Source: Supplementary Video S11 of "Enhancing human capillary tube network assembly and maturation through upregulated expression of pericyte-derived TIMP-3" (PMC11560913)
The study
The authors grow human umbilical vein endothelial cells (ECs), alone or with human brain pericytes, in 3D type I collagen gels under serum-free, defined conditions (insulin-containing supplement, FGF-2, SCF, IL-3, SDF-1α). The pericytes carry a doxycycline-inducible gene for TIMP-3, a metalloproteinase inhibitor, and the authors test what inducing it does to capillary assembly.

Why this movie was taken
It is the early-period control, with ECs only, no pericytes and no doxycycline. It is a single panel of transmitted-light (brightfield) images in greyscale, with no fluorescent marker. ECs are seeded as dispersed cells throughout the gel (2 million per mL in the methods), so some lie out of focus. Stated period 0–56 h, one image every 15 min, 10× objective. Scale bar 100 µm; the frames print "No timestamp data".

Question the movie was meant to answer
How do the shape, size and arrangement of ECs cultured alone, without doxycycline, change over this early period?

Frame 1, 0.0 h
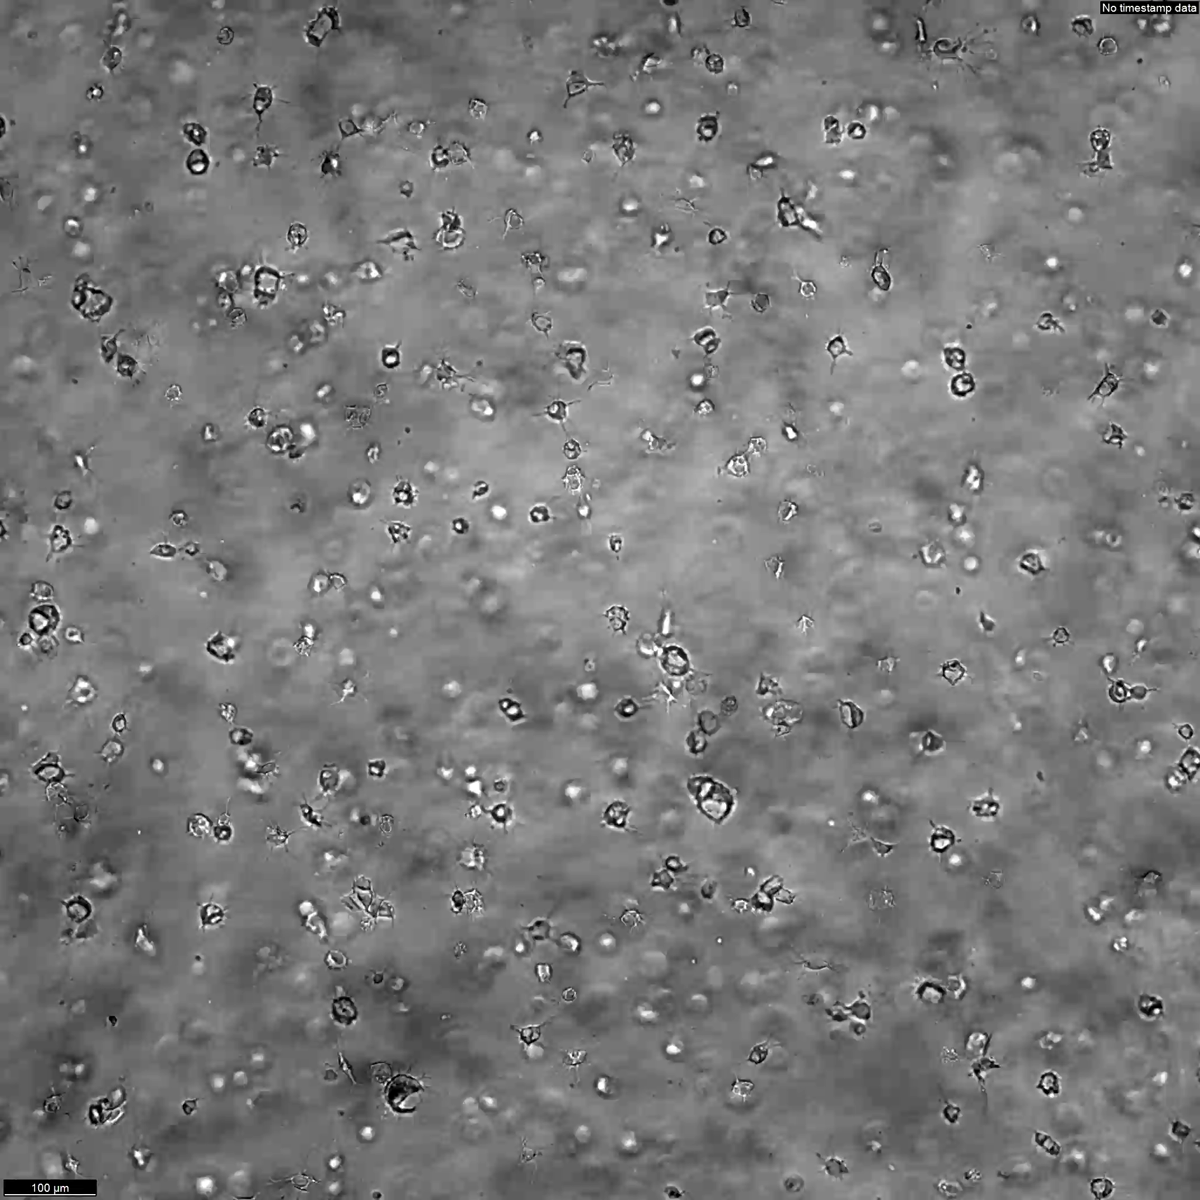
Human umbilical vein endothelial cells are starting here as scattered single cells that must build tubes from nothing. In 3D collagen I, work on similar cultures shows that they grip the fibrils through integrins (chiefly α2β1) and, via Cdc42/Rac signalling, form pinocytic vacuoles that fuse into lumens. Membrane-type metalloproteinases such as MT1-MMP clear collagen around them, leaving tunnels through which cells move and join. The insulin supplement, FGF-2, SCF, IL-3 and SDF-1α support survival and morphogenesis. In the wider study, pericyte TIMP-3 should restrain that proteolysis; this culture has neither pericytes nor doxycycline, so it shows what endothelial cells do unaided.

At this point assembly has barely begun. Most cells are separate and compact, roughly 15–30 µm across, with only some pairs and small clusters and no continuous cords. They are not inert, though: many extend short, spiky processes into the collagen, so they have already attached and begun probing, probably because filming started some time after seeding. A few larger cells or clusters enclose a clear interior, which may be an early vacuole or lumen, although without a marker a refractile rounded body could look similar. Other cells lie above or below focus, so the population is denser than the sharp outlines suggest.

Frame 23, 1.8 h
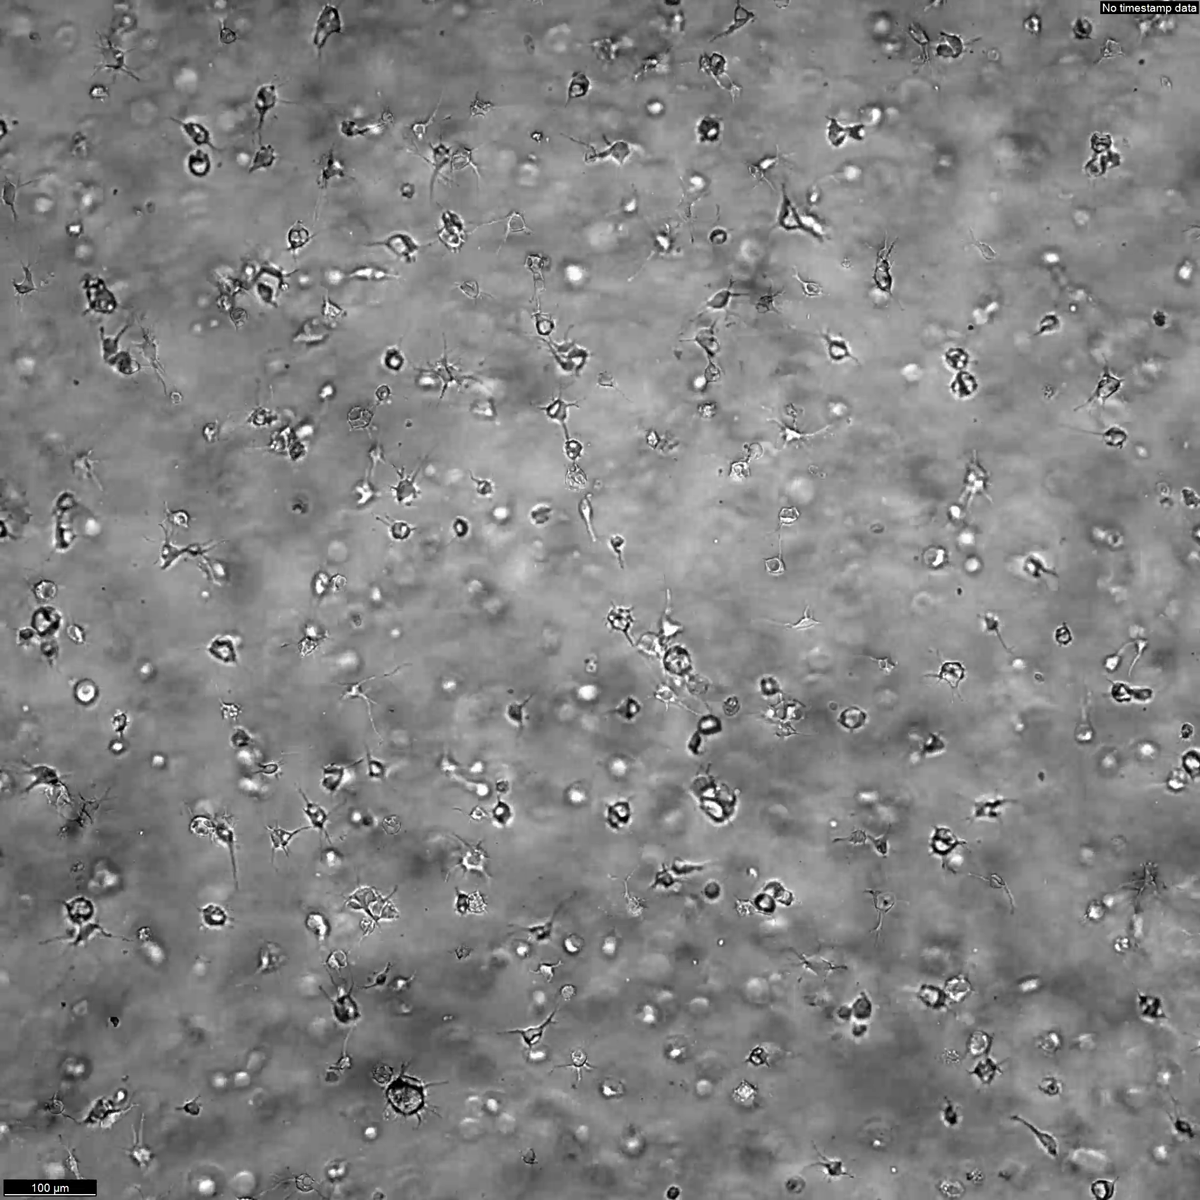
The endothelial cells are moving from attachment to active exploration of the collagen. Many short spikes have become longer, often branched processes, some reaching about 40–60 µm, and several compact cells are now spindle-shaped or drawn out on one side. Growth this quick is probably driven by Rac/Cdc42-dependent actin assembly, with integrins gripping fibrils and myosin pulling against them. The probing is reversible: one small cluster in the lower right sends processes out and then draws back into a compact form.

Most cell bodies have shifted only modestly, so reach is outpacing migration. Some neighbours now appear bridged by thin processes, but focus alone cannot prove contact, and no continuous cords exist. Many cells remain round, so the response is uneven.

The clear interiors noted earlier do not behave alike. The large cluster below the centre becomes more irregular and its clear space shrinks to about half, and another body near the left edge loses its clear space. By contrast, a body at lower left closes from an open crescent into a complete clear-centred ring. Stable lumens therefore look less likely in the first two and remain untested in the third.

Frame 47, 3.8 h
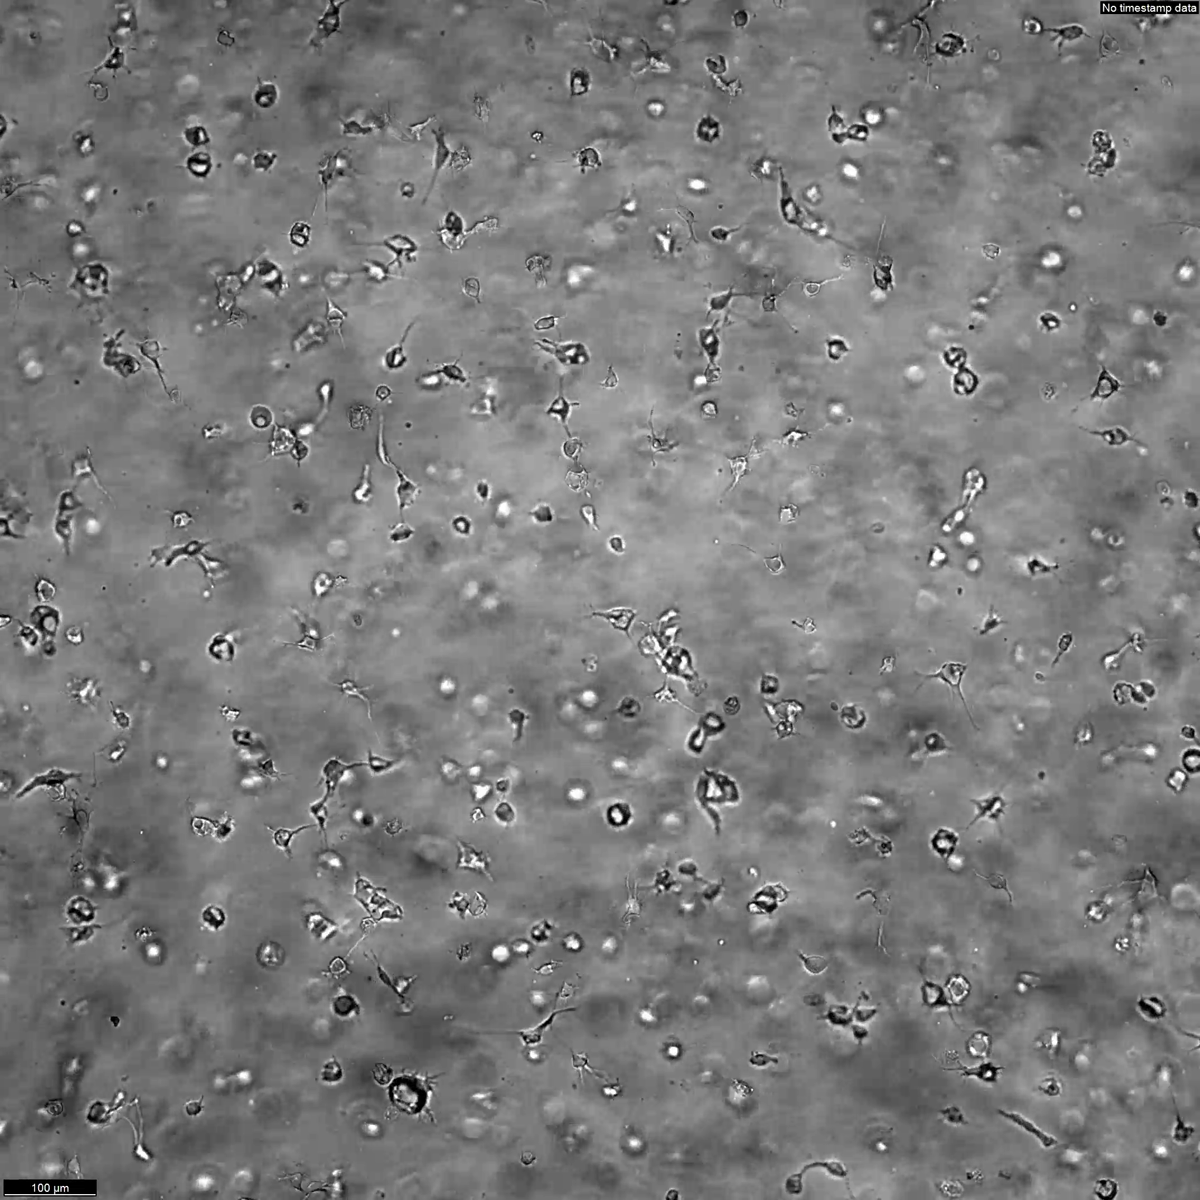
The endothelial cells are starting to polarise: several have replaced a halo of spikes with one or a few dominant processes. Right of centre, a formerly spiky round cell is now triangular, with a process about 60 µm long. The cluster below the centre sends out a single thick process late in the interval. Local Rac/Cdc42 activity is probably being reinforced on one side while myosin withdraws the rest, letting the cell pull in one direction.

Contacts remain provisional. Left of and below the centre, neighbouring cells now form a short chain, and above it a drawn-out cell reaches its neighbour. Yet the beaded row above the centre has lost thin bridges, and some of its cells have rounded up. In the lower centre, an elongated cell shortens into a loose group of compact bodies. Thin links probably fail unless stable junctions form.

The large clear-centred body at lower left keeps its overall size, while its clear interior becomes slightly larger and better enclosed. That could be an early vacuole, but a rounded cell or cluster refracting light would look similar, so lumen expansion is still not established.

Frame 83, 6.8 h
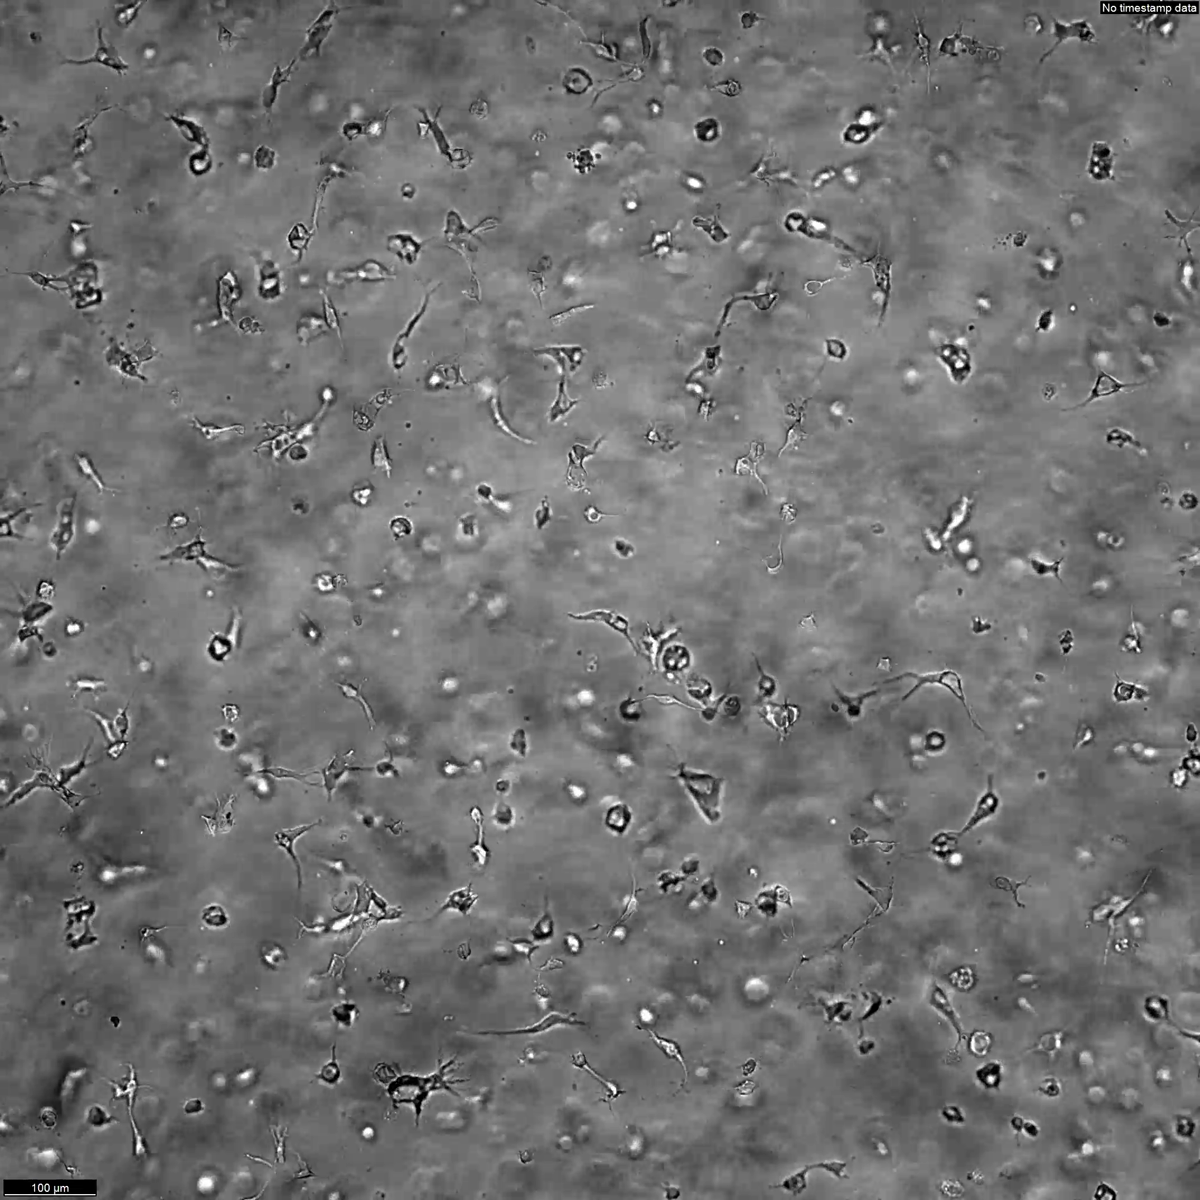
The endothelial cells are shifting from probing to pulling and joining: more have become spindles or broad triangles, and several neighbours now form short chains. Right of centre, the polarised cell sends a second process toward a compact neighbour, which then extends processes of its own. Below them, a spiky cell elongates against a rounded one, and two spindles nearer the bottom appear to align into a thin strand about 100 µm long. Extension toward a neighbour could reflect guidance through tensed, aligned collagen, soluble cues or chance. Junctions, probably VE-cadherin-based, may then hold the contacts.

The clustered body below the centre spreads into a triangle, and the clear-centred body at lower left becomes angular with thick branches, so its interior is not rounding up into an expanding lumen. In the central cluster, a rounded body now shows several clear compartments. These could be vacuoles, but degeneration can look similar. Many cells remain round, and there is still no continuous network.

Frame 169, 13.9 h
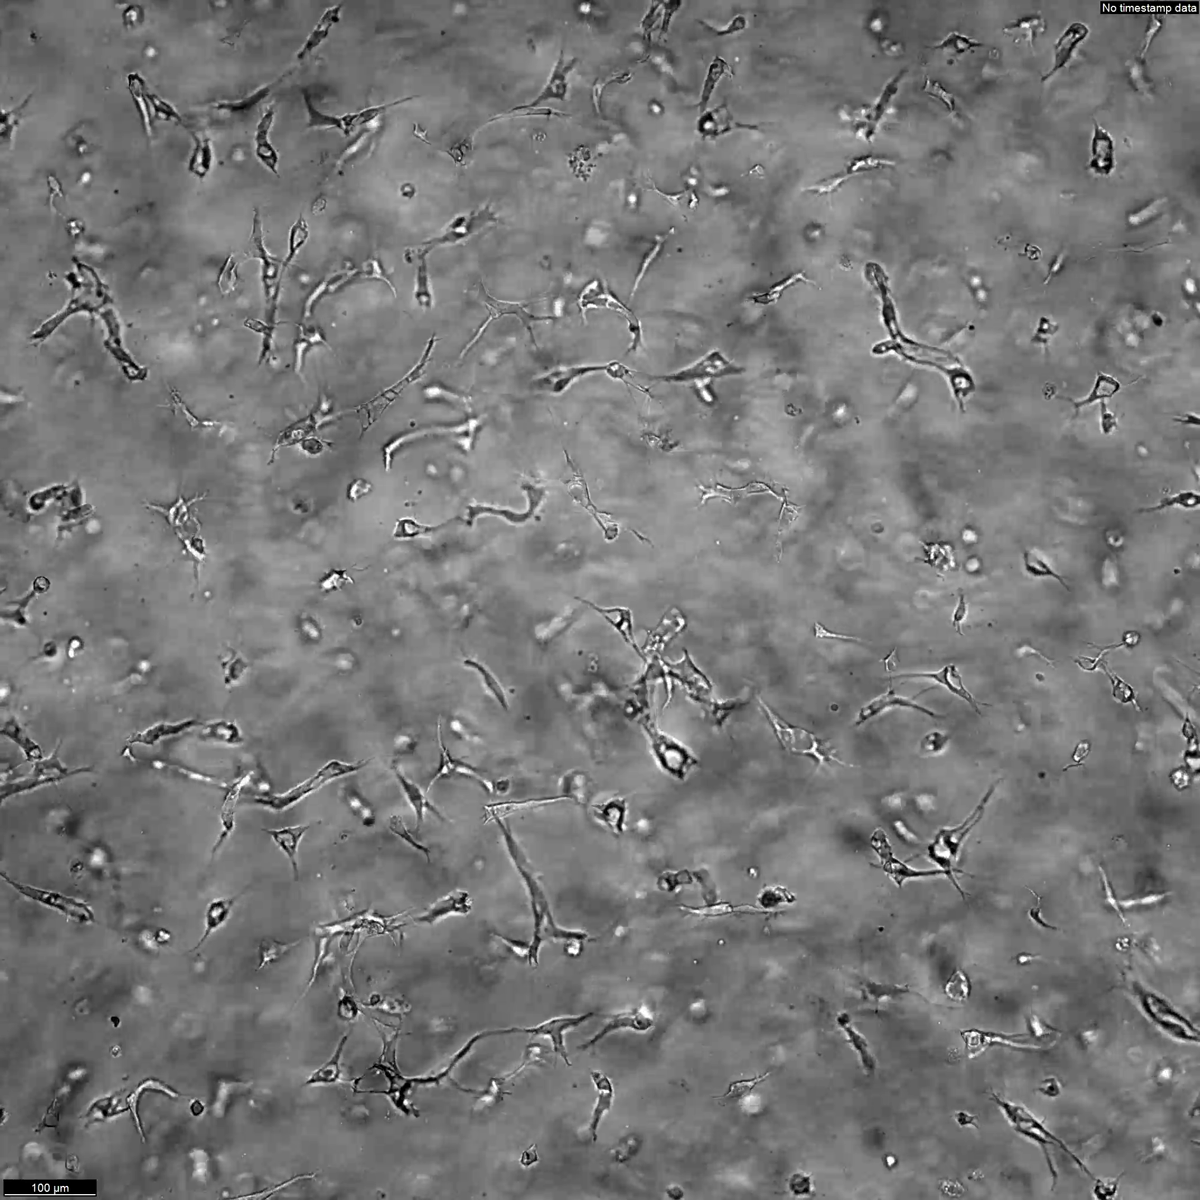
The endothelial cells are now assembling multicellular cords, and far fewer remain round. In 3D collagen, MT1-MMP-dependent clearing lets cells advance and leaves tunnels that others can follow; that probably underlies this shift, though the tunnels are not resolved here. The clear-centred body at lower left joins a nearby spindle by about 10.4 h, in what becomes a cord over 200 µm long. The triangular cell below the central cluster stretches toward it and appears joined by about 12.8 h.

Joining still proceeds by trial and error. Right of centre, the compact neighbour pulls back and rounds up by 8–9 h, then re-extends and seems to reconnect by 12.8 h. The thin strand noted below them collapsed, so that alignment was temporary. Contacts probably last once junctions resist contractile pull.

The compartmented central cluster spread and branched, which argues against wholesale degeneration. Some cords, notably at upper right, have paired edges around a paler core: possible early lumens, but thick cell margins could look similar.

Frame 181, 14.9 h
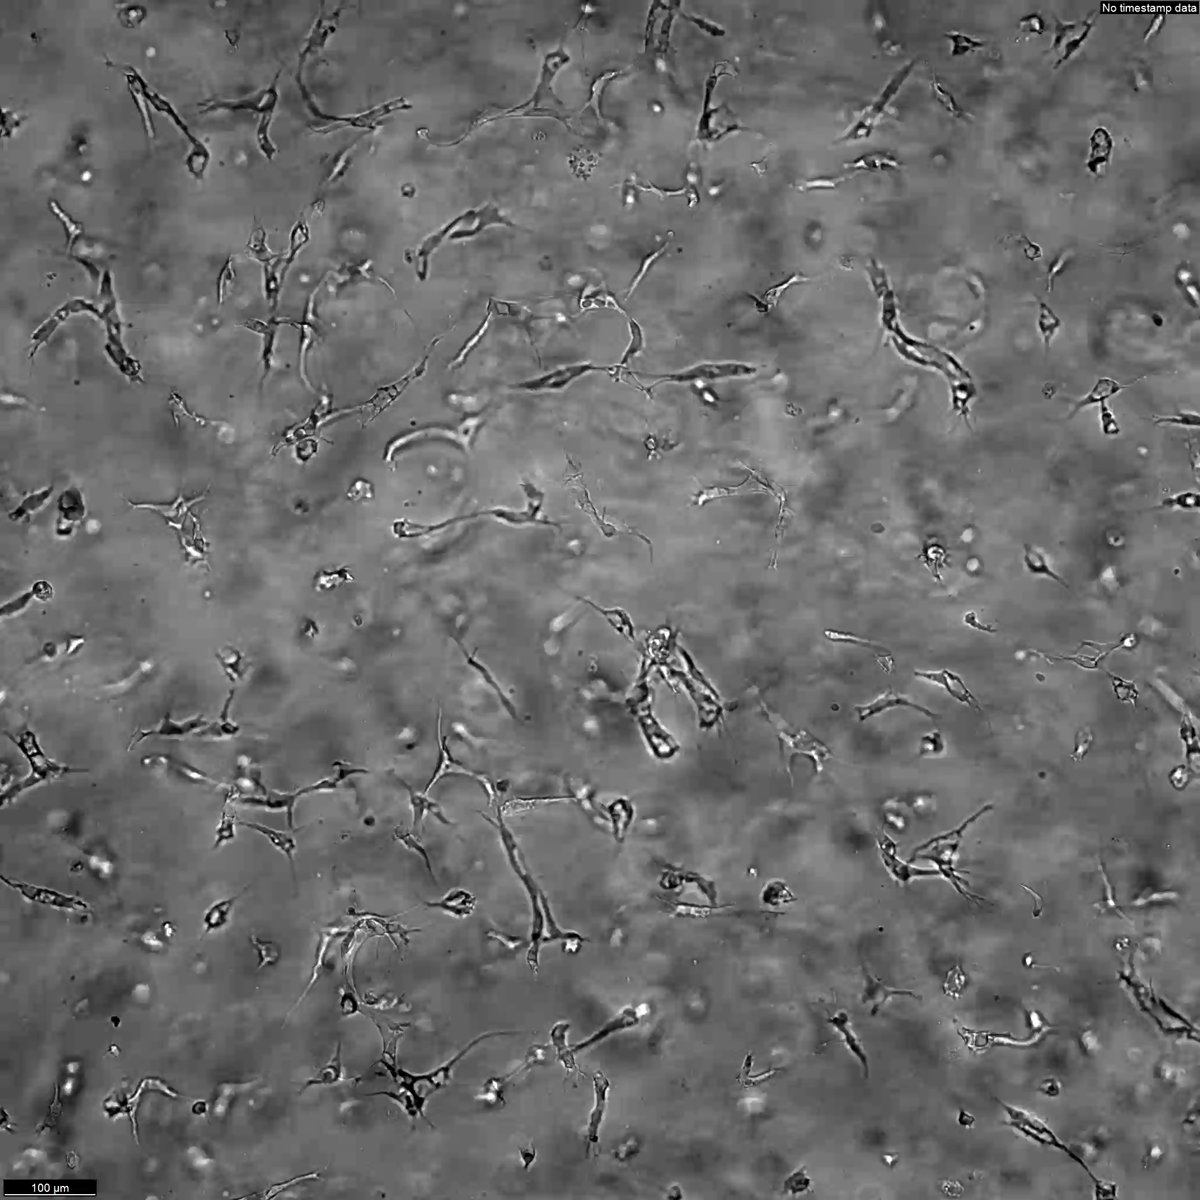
The endothelial cells are remodelling their cords by exchanging partners, so the gain in connectivity over this hour is modest. Near the top left, a long cell that had reached toward its left neighbour now curves into the cell on its right. At bottom centre, the thin strand leaving the dark cluster thins to a barely visible thread at its right-hand partner by about 14.2 h and stays parted as that partner draws away and aligns with the next cell into a thicker cord. Right of centre, two spindles also lose their link. Actomyosin tension is probably testing each contact, with weak junctions or thin processes failing first.

Other contacts gain support: above the centre, the curved cell meets the two drawn-out spindles at an apparent three-way branch. The central cluster gathers into two thick arms, and the upper-right cord loses its side branch and becomes smoother. Its paired edges persist without clear widening, so a lumen remains possible but unproven.

